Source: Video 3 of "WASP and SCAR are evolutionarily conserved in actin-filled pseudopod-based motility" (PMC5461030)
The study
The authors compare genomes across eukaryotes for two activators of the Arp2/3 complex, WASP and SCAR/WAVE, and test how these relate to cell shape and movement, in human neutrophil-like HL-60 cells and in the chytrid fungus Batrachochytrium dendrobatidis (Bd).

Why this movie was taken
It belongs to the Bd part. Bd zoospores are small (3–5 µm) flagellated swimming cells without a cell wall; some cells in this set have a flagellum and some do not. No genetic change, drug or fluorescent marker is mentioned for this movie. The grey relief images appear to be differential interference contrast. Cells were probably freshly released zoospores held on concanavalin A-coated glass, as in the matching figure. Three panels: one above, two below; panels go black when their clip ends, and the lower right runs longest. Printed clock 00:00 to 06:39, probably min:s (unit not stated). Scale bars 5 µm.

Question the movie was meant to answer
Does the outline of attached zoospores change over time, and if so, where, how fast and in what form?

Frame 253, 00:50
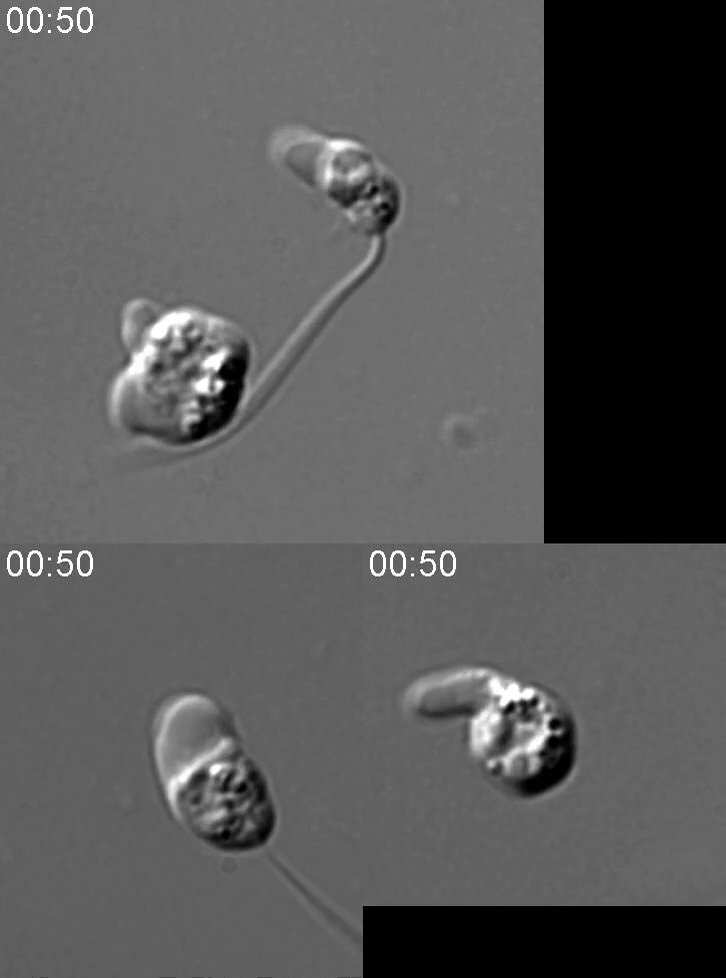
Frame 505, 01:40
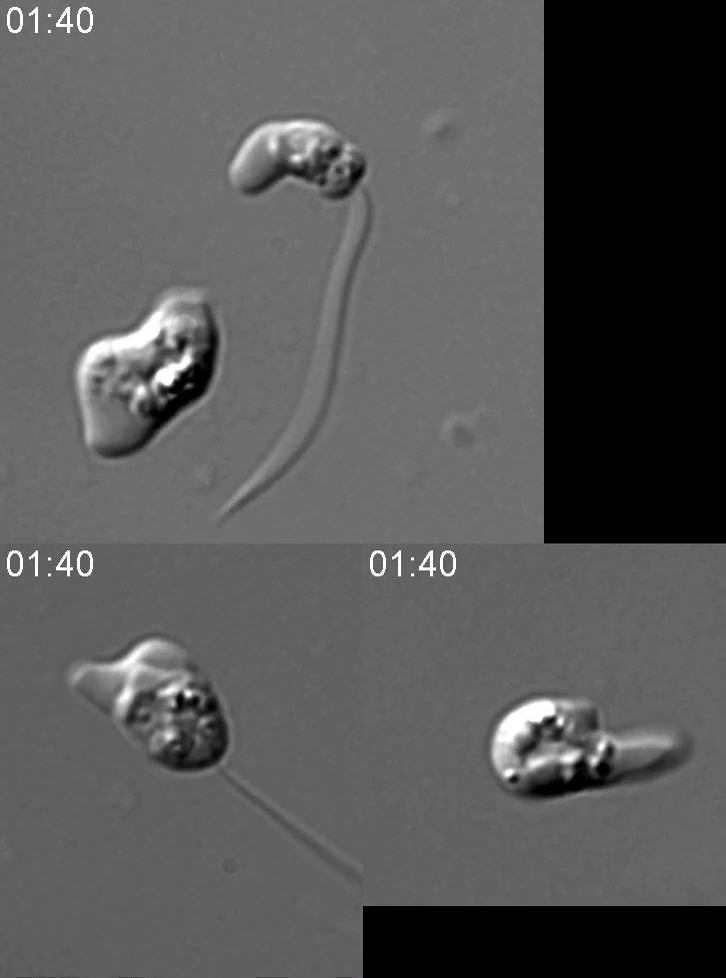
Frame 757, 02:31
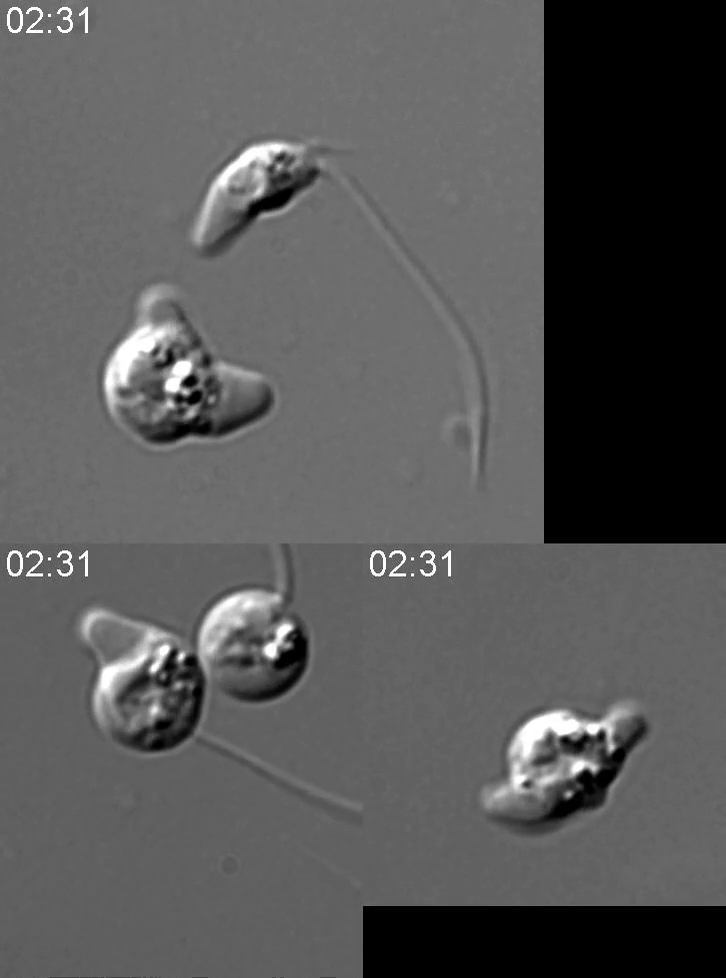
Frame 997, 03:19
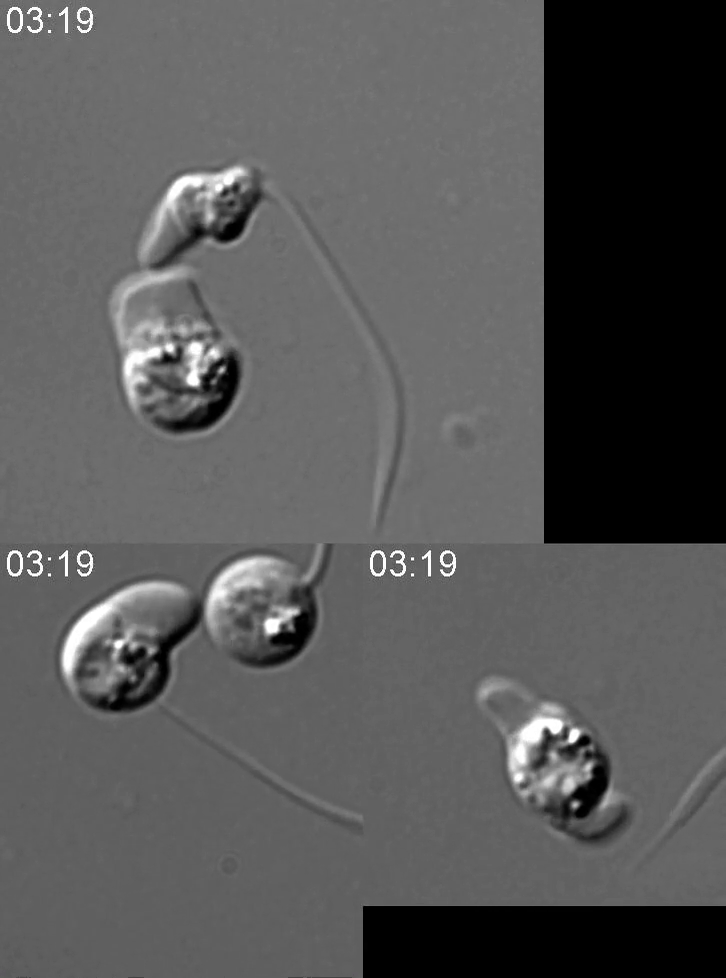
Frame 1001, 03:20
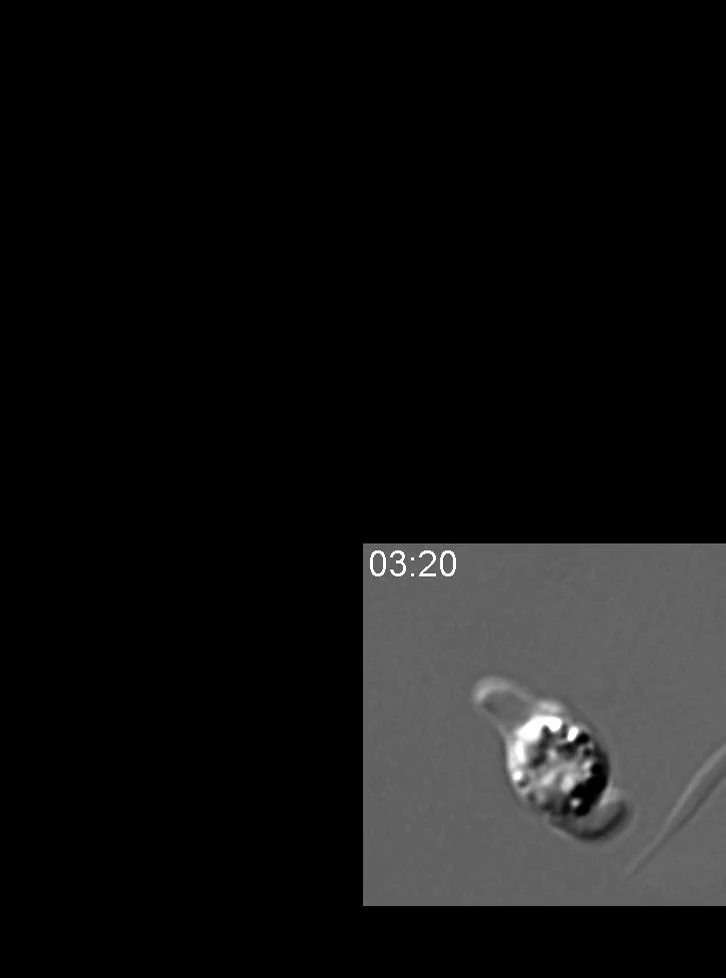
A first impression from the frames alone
Protrusions sweep the same way round the cell several times, then the sense of travel reverses. Seen: sampled sweeps before about 04:10 are mostly counterclockwise as displayed (00:22-00:45, 01:20-02:05, lower lobe 02:51-03:13, 03:20-03:59). After about 04:15 they run clockwise (left flank to top to right, 04:22-05:08; right to lower right, 05:30-05:51). The granular body does not obviously turn with them. The notes describe travelling lobes but not a run of one handedness followed by a switch. Inference: the cell may carry a lasting bias, such as a circulating actin or activator wave that can reverse, a tilted contact patch, or an off-centre organelle. Chance is not excluded with about six sweeps in one cell.

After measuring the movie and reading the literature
Fungal cell's protrusions circle it, then reverse
In two flagellum-free chytrid fungus cells stuck to glass, protrusions slid round the cell mostly in one direction and later in the other, as known from the amoeba Dictyostelium, but the runs are imperfect and a lasting switch of direction is not proved statistically.

Zoospores of the chytrid Bd, stuck to concanavalin A glass, push out actin-dependent lobes. The first reader noticed lobes on one cell sliding mostly counterclockwise, then clockwise.

What fails first. Scored lobe by lobe, 3 of 4 went counterclockwise before 250 s and 2 of 3 clockwise afterwards, which chance easily gives (p 0.49). A lasting switch is significant only with blocks shorter than a lobe's life (p 0.02 at 15 s, 0.10-0.27 at 30-50 s). One early lobe went clockwise (02:01-02:46), an old lobe kept creeping counterclockwise while the clockwise one passed, and counterclockwise motion returns after about 06:05.

What stands. An angle-time map of the outline shows lobes that truly travel. The pattern averaged 38 deg/min counterclockwise over 250 s, a bias fairly hard to put down to chance (p 0.007-0.065 with 30-50 s blocks), then 43 deg/min clockwise from 310 to 355 s. The clearest clockwise lobe ran from left flank over the top to the right. The granular body stayed within 2-39 degrees; control rotations and sweeps were recovered.

The one other flagellum-free cell, top left, also shows both senses, in the opposite order. A broad lobe went clockwise from right through bottom to left in the first 70 s (by eye); then two lobes ran counterclockwise together, 53 deg/min and 94% of samples over about 70-175 s. Its switch is likewise not significant at 30 s blocks (p 0.20), and its body rocked 39 degrees and back, about a fifth of the lobe travel. The single flagellate cell measured showed no net sense. The two other Bd movies could not test it.

So in 2 of 2 flagellum-free cells protrusions travel in both senses, and opposite orders make a fixed chirality or an image distortion unlikely (inference). Whether a cell remembers a direction, and what drives it, is untested: there is no live marker, and some lobes pivot on a fixed base.

The source paper's Figs 5-7 and S4 and the passages read give pseudopod frequency, speed, actin dependence and crawling tracks, not lateral travel. The behaviour is known in Dictyostelium: Maeda 2008 (PMC2581918) used the same kind of map and shows one cell changing from right-handed to left-handed rotation at 36 deg/min. What is left as new is the fungus and the shorter runs, in two cells.

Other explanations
(1) Chance grouping of lobes that each drift either way, ~35%. For: Fisher p 0.49; change-point p >=0.1 at 30-50 s blocks; mixed signs in both periods. Against: CCW bias over 0-250 s (p 0.007-0.065, 30-50 s blocks); two top-left lobes moving CCW together. Under this rival single lobes still travel, but the cell keeps no lasting sense.
(2) Body turning on its attachment carries the lobes, ~5% as sole cause. Against: lower-right body stays within ~39 deg. For a partial part: top-left body turned -39 then back +37 deg in the same sense as its lobes, about a fifth of their travel.
(3) Tilted contact patch, focus or flow, ~5%. For: some tips leave focus, so projected angle is uncertain. Against: opposite order in two cells; bulges stay traceable. A swimming cell's flagellum touches about 02:50-03:15 without an obvious switch.
(4) Fixed organelle chirality: not supported, both senses occur in each cell. Off-centre organelle: not testable.

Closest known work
Nearest: PMC2581918 (Maeda 2008, Dictyostelium; passages opened). Same kind of map (edge radius by angle and time); 'rotation' = lateral propagation of pseudopodia; Fig 3B is one cell changing from right-handed rotation at 36 deg/min to left-handed at 36 deg/min. Same: travelling pseudopods, both senses in one cell, similar rate (here about 38-53). Differs: amoeba, runs of 10-20 min, 53 cells per state, PI3K/PTEN tested. LEFT AS NEW: only the organism (a chytrid fungus) and the shorter runs, in 2 cells. It cites Killich 1993 for earlier rotation patterns (not opened).
PMC3305346 (Driscoll 2012; passages opened): front-to-back curvature waves along cell sides; no handed reversal in passages read.
PMC2851664 (abstract only): Dictyostelium actin waves can change direction.
PMC7725310 (passages opened): start/stop kinetics of 138 Bd pseudopods; no handedness in passages read.
PMC7213984, PMC12818911 (passages opened): chytrid actin and pressure; nothing on circling protrusions in passages returned.

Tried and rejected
First lower-right segmentation merged a flagellum and the panel edge; replaced. First top-left outline gave a false stationary block before 70 s; redone, but that outline still cuts off lobes in places (frames 401, 561, 721), so the early CW run rests on eye and the later CCW run on a clean re-track from 70 s. Lower-left cell: neighbour contact spoils its map at ~120-165 s; only 0-84 s used. Its lobe swings both ways about the front. The small flagellate cell at top right was not measured. The strict 'all CCW then all CW' rule was rejected. Lobe-level sign test gave no support. Only every 4th frame was available. Tests that need other data: many flagellate and flagellum-free cells, an actin marker, known image orientation.

